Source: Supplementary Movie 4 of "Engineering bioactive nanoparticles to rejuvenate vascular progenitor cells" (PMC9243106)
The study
The authors work with human endothelial colony-forming cells (ECFCs), blood vessel progenitors grown from umbilical cord blood, from normal pregnancies or pregnancies with gestational diabetes (GDM). They attach multilamellar lipid nanoparticles to the cell surface, loaded with either vehicle (Vh-NP) or the TGF-β receptor inhibitor SB-431542 (SB-NP), and test cell behaviour.

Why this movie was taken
It is one of four wound healing films (normal or GDM cells, each with Vh-NP or SB-NP). This one shows GDM-ECFCs with SB-NP. A cell-free gap was made in a cell layer on a dish and followed by time-lapse brightfield imaging. Single panel between black side bars; the gap runs vertically. The clock at top right runs from 0:00 to 14:00 (hours after wounding). The white scale bar is probably 1 mm, as in the matching figure; its label is not readable. The nanoparticles can carry the red dye DiI, but the paper does not say what the red-orange tint here reports.

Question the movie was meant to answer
How do the cells on either side of the gap behave over time, and does the width of the gap change?

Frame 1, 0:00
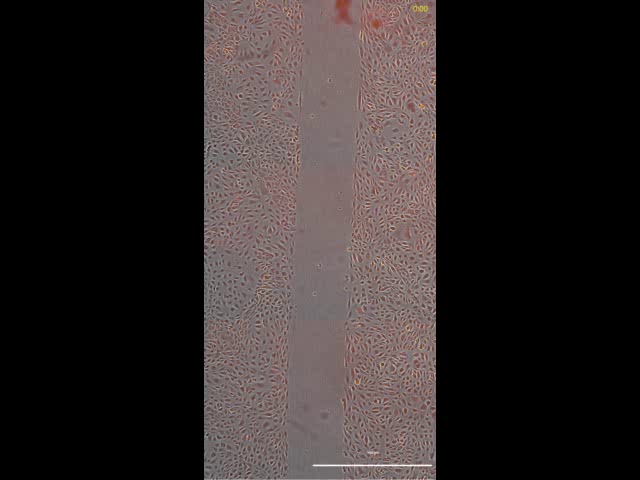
Two confluent sheets of GDM-exposed ECFCs face each other across bare dish, and no cells have yet advanced into the gap. ECFCs are vessel progenitors that form a cobblestone-like endothelial monolayer, held together by VE-cadherin junctions and anchored to matrix by integrins. In other endothelial sheets, losing neighbours on one side releases contact inhibition: edge cells polarise, extend Rac-driven lamellipodia and pull followers along through their junctions. Division can add cells, but over 14 hours migration usually contributes more to closure.

The experiment probes TGF-β signalling in this response. SB-431542 blocks the type I receptors ALK5, ALK4 and ALK7, reducing SMAD2/3 signalling, which can restrain endothelial migration and promote mesenchymal change. Carrying the drug on the cell surface should concentrate it on the cells themselves. This film alone cannot isolate the drug's effect; that needs the Vh-NP film.

At 0:00 the margins are straight and the gap is roughly 0.5 mm wide, if the bar is 1 mm. Many edge cells lie elongated along the border, probably because they grew against a barrier, and no clear protrusions cross it. Behind them the sheets are dense, with a few sparser patches. The few small, round bodies in the gap are probably loose cells or debris. The uneven tint cannot be read as nanoparticle loading.

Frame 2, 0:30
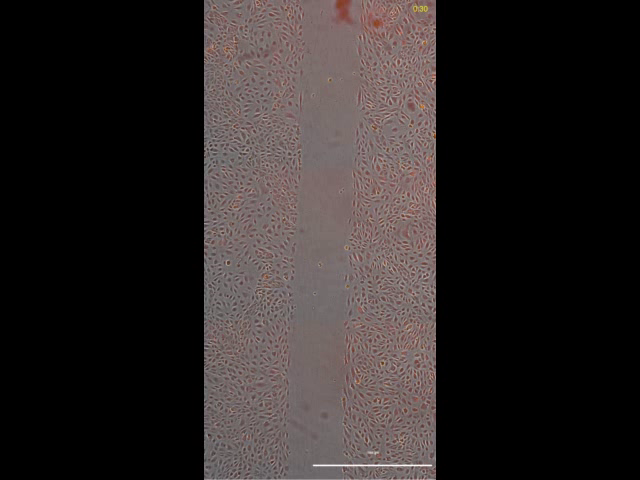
The two endothelial sheets have not measurably closed the gap in the first half hour. Both margins stay almost straight, and most edge cells still lie along the border rather than pointing into the open space. Small shifts of individual edge cells are too slight to count as an advance. In other endothelial sheets, edge cells need time to build Rac-driven protrusions, form new integrin adhesions and turn their polarity toward the free side before the margin moves. These ECFCs are probably in that preparatory phase, but thin lamellipodia could be missed at this resolution.

Behind the margin, cells change position slightly relative to their neighbours, so the monolayer is alive and motile without yet moving as a sheet. One bright, rounded cell has appeared within the sheet left of the gap; it may be rounding for mitosis, or be dying or loosely resting on top. Some small bodies in the gap shifted or vanished while others stayed, supporting the idea that several are loosely attached.

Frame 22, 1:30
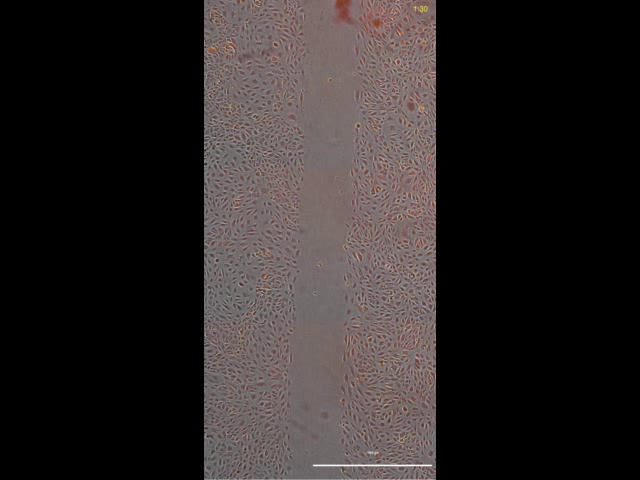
The sheet left of the gap has begun to move: along its middle stretch, edge cells have advanced by up to about one cell width (roughly 20-40 µm if the bar is 1 mm), and this was already under way by 1:00. Bodies stuck to the dish in the gap held their positions, so this is migration and not stage drift. The facing margin has moved about half as far, and the gap is only slightly narrower.

Leading cells on the left have spread apart while followers remain close behind, suggesting that the edge is loosening and crawling forward without breaking away from the sheet. New integrin adhesions and actin-driven protrusion probably power this, though neither is resolved. Many edge cells still lie along the border, so reorientation toward the gap is incomplete.

The cell that had rounded in the left sheet by 0:30 was replaced at 1:00 by two smaller cells lying side by side in its place, so it most likely divided. Others have rounded elsewhere by 1:30, including one with a dark centre at the right margin. ECFCs are therefore probably dividing within the sheets while the edge starts to crawl.

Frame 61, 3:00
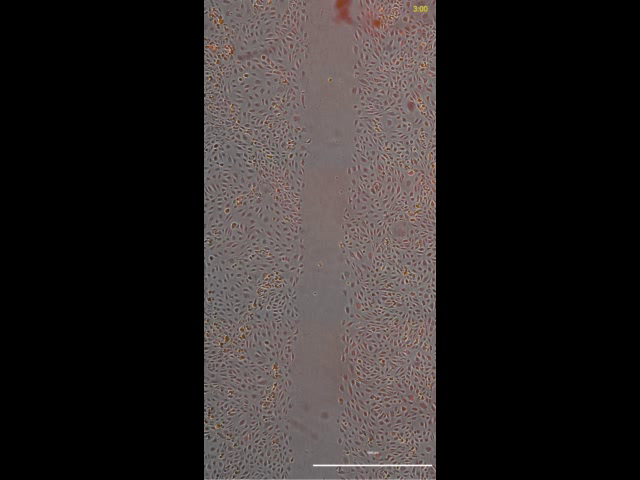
Both endothelial sheets are now moving into the gap, so the wound response is no longer mostly one-sided. Each margin has crawled forward roughly 15-20 µm on average since 1:30, and up to about 35 µm in places (if the bar is 1 mm), narrowing the gap by a little under a tenth, to about 0.4 mm. Bodies stuck to the bare dish stayed put, while a bright cell at the lower right margin travelled inward with the edge.

The sheets stay largely continuous behind slightly scalloped edges, although one curved cell at the upper left margin has stepped just ahead of its neighbours. That fits collective migration, with junctions probably holding most followers to leaders as the edge cells pull on new adhesions. Many edge cells still lie along the border, so advance does not require every cell to turn toward the gap.

The cell that rounded at the right margin at 1:30 gave way by 2:00 to two small cells side by side, the likely daughters of a division at the wound edge itself. Bright, refractile clusters have also become more numerous in both sheets, especially the left. They may be crowded, rounding or dying cells, though a focus change could exaggerate them.

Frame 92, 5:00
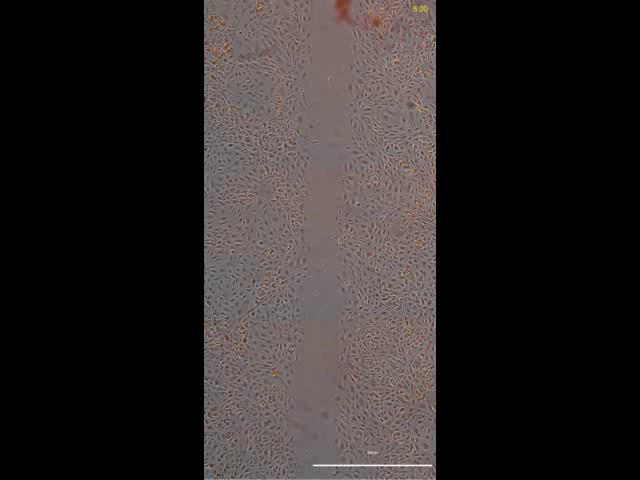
Both endothelial sheets keep advancing at a fairly steady pace. Each margin has moved roughly 25-35 µm since 3:00 (if the bar is 1 mm), narrowing the gap by about an eighth overall and leaving it around 0.3 mm wide in the middle stretch, where it is narrowest. A body on the bare dish in the upper gap holds its place, so the cells are moving, not the field.

Along most of the wound, cells behind the edges remain closely packed, so followers are keeping up, probably through junctional pulling and their own traction. The upper left margin is an exception: a few cells, including a slender one pointing into the gap, have pulled ahead, leaving bare dish between themselves and the sheet. Their contacts have probably thinned or parted, so single-cell crawling now accompanies the sheet movement. On the facing margin a fan of slender cells also points toward the gap, suggesting that polarity is turning toward free space, though many edge cells still lie along the border.

The refractile clusters in the left sheet stay in the same places as the edge moves away from them. Softer image detail after 4:30 makes them look dimmer, so it cannot measure recovery or loss of cells.

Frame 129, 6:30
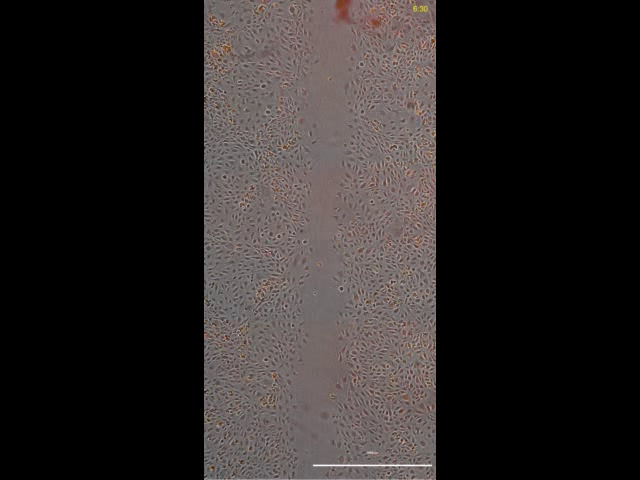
Both endothelial sheets are still closing the gap, at nearly the same pace as between 3:00 and 5:00. The margins advanced unevenly, by roughly 10-40 µm (if the bar is 1 mm), most clearly in the stretches just above and below the middle and least toward the lower end. The body stuck in the upper gap stayed put, so the cells are moving. The steadiness suggests that the sheets are crawling under a sustained drive rather than a brief burst set off by wounding.

The edges are becoming more ragged, with individual cells ahead of their neighbours and small spaces between them. Edge cells are probably spreading and loosening their junctions while most followers stay close enough to keep the sheets connected. The bright cell at the lower right margin now sits on its own ahead of the edge.

A cell in the right sheet that had rounded at 5:00 was replaced at 5:30 by two neighbouring cells, a likely division. More dark-centred, haloed round cells now dot both sheets, including one alone at the right margin, and most are probably entering mitosis, although loose or dying cells remain possible. The refractile clusters are still in place.

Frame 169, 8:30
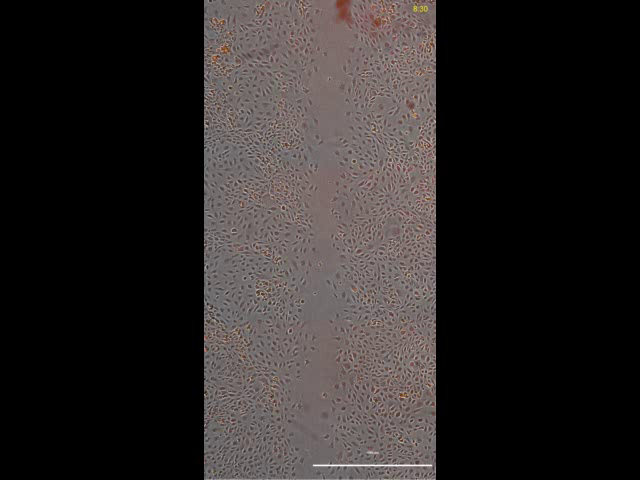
Both endothelial sheets are still closing the gap, and nowhere have they met. Each margin has advanced unevenly, roughly 10-60 µm (if the bar is 1 mm), narrowing the gap by about a fifth to a quarter, to about 0.2 mm along its middle stretch. This favours sustained migration. Bodies stuck to the bare dish stayed put, whereas the small bright cell ahead of the lower right margin moved steadily inward, either crawling or carried by a crawling cell.

The leading rows are now looser: single cells sit about a cell length ahead of their neighbours, with more space between them than deeper in the sheet. Edge cells probably spread and remodel their junctions faster than followers fill in.

The lone cell that rounded at the right margin at 6:30 became two small touching cells by 7:00, which had moved apart by 8:00. One cell giving way to two in open space is hard to explain except by division, so mitosis is adding cells at the very front. Another, nearer the top of the right sheet, also became a pair by 7:00. A third, round from about 7:00 to 8:00 in the upper right sheet, left no clear pair, and a further one has just rounded there at 8:30.

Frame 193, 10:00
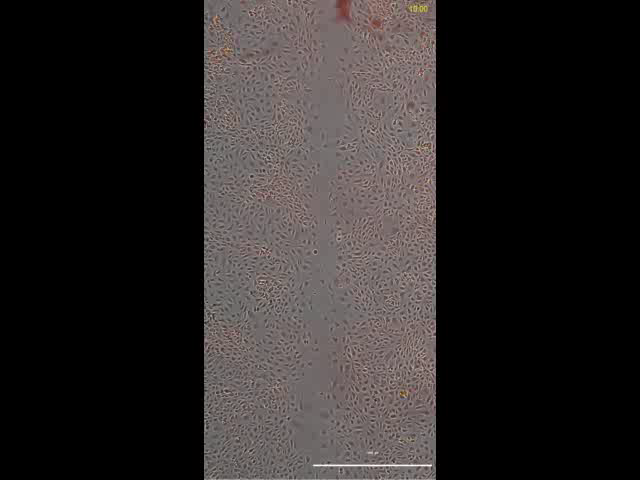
Both endothelial sheets are still crawling toward each other, but a strip of bare dish separates them along the whole gap. Most stretches have narrowed by roughly 20-60 µm (if the bar is 1 mm), and the middle is now only about 0.1-0.15 mm wide. A body on the dish below the middle stayed put, while the small bright cell ahead of the lower right margin moved further inward.

The sheets remain connected behind uneven fronts, so junctions and traction by followers probably still sustain the advance. Some right-hand edge cells in the upper half now lie across the gap's axis, consistent with polarity turning toward free space.

The cell that had rounded in the upper right sheet at 8:30 was replaced by a close pair at 9:00, another likely division. By 10:00 a single cell at the left front has rounded with the same dark centre and bright halo, so it is probably in mitosis. Two touching bright bodies almost opposite, at the right margin, are a weaker case: that spot was already bright at 9:00, and no single dark-centred round cell came before them. They may be crowded, loose or dying cells.

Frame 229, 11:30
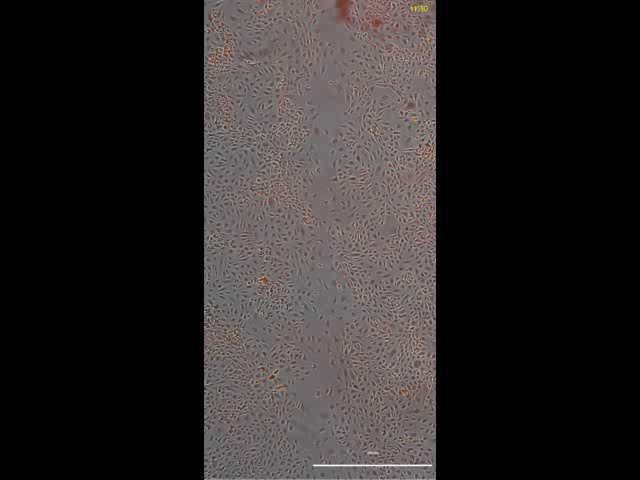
Both endothelial sheets are still closing the gap, and the middle and lower-middle stretches are nearly bridged. Scattered front cells there now lie within about one or two cell lengths of the opposite sheet. Thin contacts could already exist, but no continuous layer has formed, and pockets in the upper and lowest stretches remain open. A body on the upper dish stayed put, while the small bright cell in the lower gap slowed as it moved further inward.

In the upper right sheet, a fan of slender cells now points into the gap, strengthening the case for polarity turning toward free space. The clear patch behind them is not a tear: it keeps a single nucleus-like spot near its centre that has moved along with it, so it is probably one very broad, flat cell, about 0.2 mm across, with small neighbours bent around its rim. Such a cell could be senescent or polyploid, and it has not joined the narrow, fast-crawling front.

The round cell at the left front was replaced by two small cells at 10:30. Another, at the upper right margin, rounded at 10:30 and was two cells by 11:00. Divisions at the fronts thus add cells as they crawl; the bright bodies at the right margin faded without an obvious pair.

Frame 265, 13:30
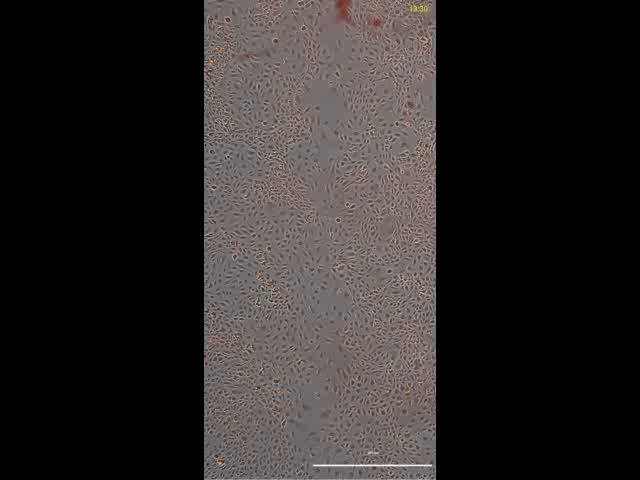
The two endothelial sheets have begun to merge through the middle and lower-middle of the wound, where scattered cells now occupy most of the former bare strip and neither front can be followed as a clear edge. Bridging is still loose: these cells sit farther apart than those deeper in the sheets, so cell contacts are likely, but a sealed, VE-cadherin-joined layer is not shown. An upper pocket and a lower pocket have each narrowed by roughly 30-60 µm (if the bar is 1 mm) but remain open, so closure is patchy. Fronts probably meet first where they were closest and best supplied with followers. In other endothelial sheets, such contact restores contact inhibition and slows crawling; overall narrowing is somewhat slower here than before 11:30, but with few clear edges left to follow, that is only weak evidence.

The small bright cell in the lower gap has stopped moving. More dark-centred, haloed round cells appear by 13:30, including two near the right-hand front above the middle. Mitosis is the likelier reading, since earlier cells that rounded like this gave way to close pairs, but detachment or death remains possible for any one of them. One rounded cell at the lower-middle right margin, seen from 12:00 to 12:30, was no longer round by 13:00, without a clear pair.

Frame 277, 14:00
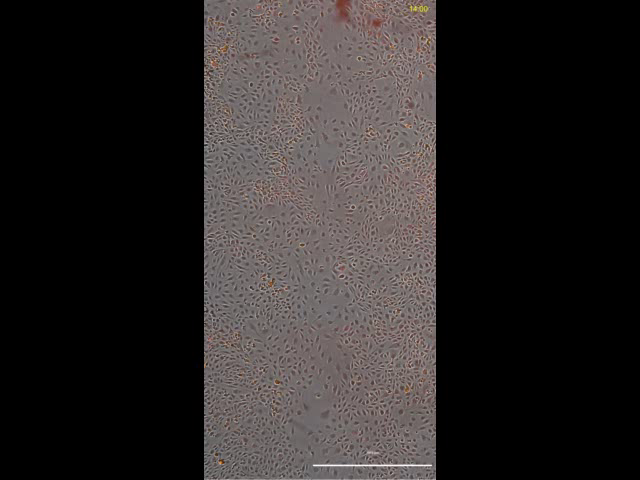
The endothelial sheets have loosely bridged much of the wound, and the last half hour brings only slight further filling, too little to tell from measurement error. Cells across the former gap now stand at about 60% of the density in the sheets on either side, so cells have reached across before the layer has refilled. Tight VE-cadherin junctions or a restored barrier cannot be inferred. An upper and a lower pocket remain sparse, with a few cells scattered in them.

Neither of the two round cells near the right-hand front is still round in place. Small close-set cells lie where each stood, probably daughters, while an elongated neighbour of one has newly rounded. Others round up elsewhere, including one left of the middle, so the layer is probably still dividing as it closes.

Over 14 hours, the middle gap went from roughly 0.5 mm to loosely bridged, its fronts moving at about 15 µm per hour per side and the upper and lower stretches at about 8-12 (if the bar is 1 mm). Collective migration carried the fronts, while division probably helped keep the sheets from thinning: cell density on either side of the wound hardly fell as the gap gained over 200 cells. Whether TGF-β receptor inhibition sped this up requires comparison with GDM Vh-NP.

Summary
ECFCs form an endothelial monolayer whose edge cells, once freed on one side, crawl on matrix through integrin adhesions and are known in other endothelia to pull followers through VE-cadherin junctions (PMC8110786). These molecules are not visible here. At 0:00, two confluent GDM-ECFC sheets carrying SB-NP faced a bare gap roughly 0.5 mm wide (if the bar is 1 mm). Neither sheet advanced measurably by 0:30, probably while edge cells polarised and built adhesions. The left sheet moved first, from about 1:00, and both were advancing by 3:00. They moved mostly as connected layers, though by 5:00 a few cells at the upper left had broken ahead over bare dish. From 6:30 the fronts loosened more widely, and fans of slender cells pointed into the gap on the right. The fronts nearly met at 11:30 and loosely merged through the middle and lower-middle by 13:30. At 14:00 the bridge remained thinner than the sheets, with sparse upper and lower pockets. Migration carried the fronts, while cells that rounded and gave way to close pairs, from 1:00 onward and even at the margins, show that division was probably supplying cells.

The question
The movie answers this clearly for the trend and partly for the endpoint. Cells on both sides migrate collectively into the gap, which narrows from about 0.5 mm at 0:00 to roughly 0.4 mm at 3:00 and 0.3 mm at 6:30. By 11:30 the middle is nearly bridged, and by 14:00 scattered cells span most of it. The fronts in the middle moved at about 15 µm per hour per side, with no long pause. Bodies stuck to the dish held their positions, excluding drift. Closure is loose and patchy, so neither complete sealing nor a restored barrier is shown. Distances depend on the assumed bar, and late edges are hard to define. Measured the same way, the GDM Vh-NP film closes at a similar pace for the first 7 hours and lags a little later (about 76% narrower at 14:00, against 85% here), while both films of cells from normal pregnancies close faster. With one field per condition, this small GDM difference cannot be credited to TGF-β receptor inhibition without replicates.

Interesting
First, the wound is bridged before it is refilled: at 14:00 the former gap holds about 60% of the cell density of the sheets beside it. Yet those sheets hardly thin, and the whole field gains about 16% more countable cells, so supply probably comes from division as well as inflow. I am fairly sure of the low density in the gap, less sure of the balance. H2B-labelled nuclei, EdU and a proliferation block would measure division's share; VE-cadherin staining and permeability assays would test the bridge.

Second, at least eight cells rounded with a dark centre and bright halo and were replaced within about half an hour by two small neighbours. The clearest stood alone at the right front at 6:30 and was two cells at 7:00. Confidence in mitosis is high for the isolated front cells and moderate deeper in the sheets, where neighbours confuse the count. Other rounded cells left no clear pair and could be detaching or dying.

Third, not all cells join the flow. Refractile clusters, more numerous by 3:00, remain in similar places in the left sheet through 14:00; they may be crowded or dying cells, or loose debris. A clear patch in the upper right sheet is probably one giant flat cell, since a nucleus-like spot stays near its centre from 0:00 to 14:00. It could be senescent or polyploid, which matters for progenitors from diabetic pregnancies. Confidence is moderate that it is a cell, low for its state. Caspase, membrane and DNA dyes and a senescence stain would separate these.

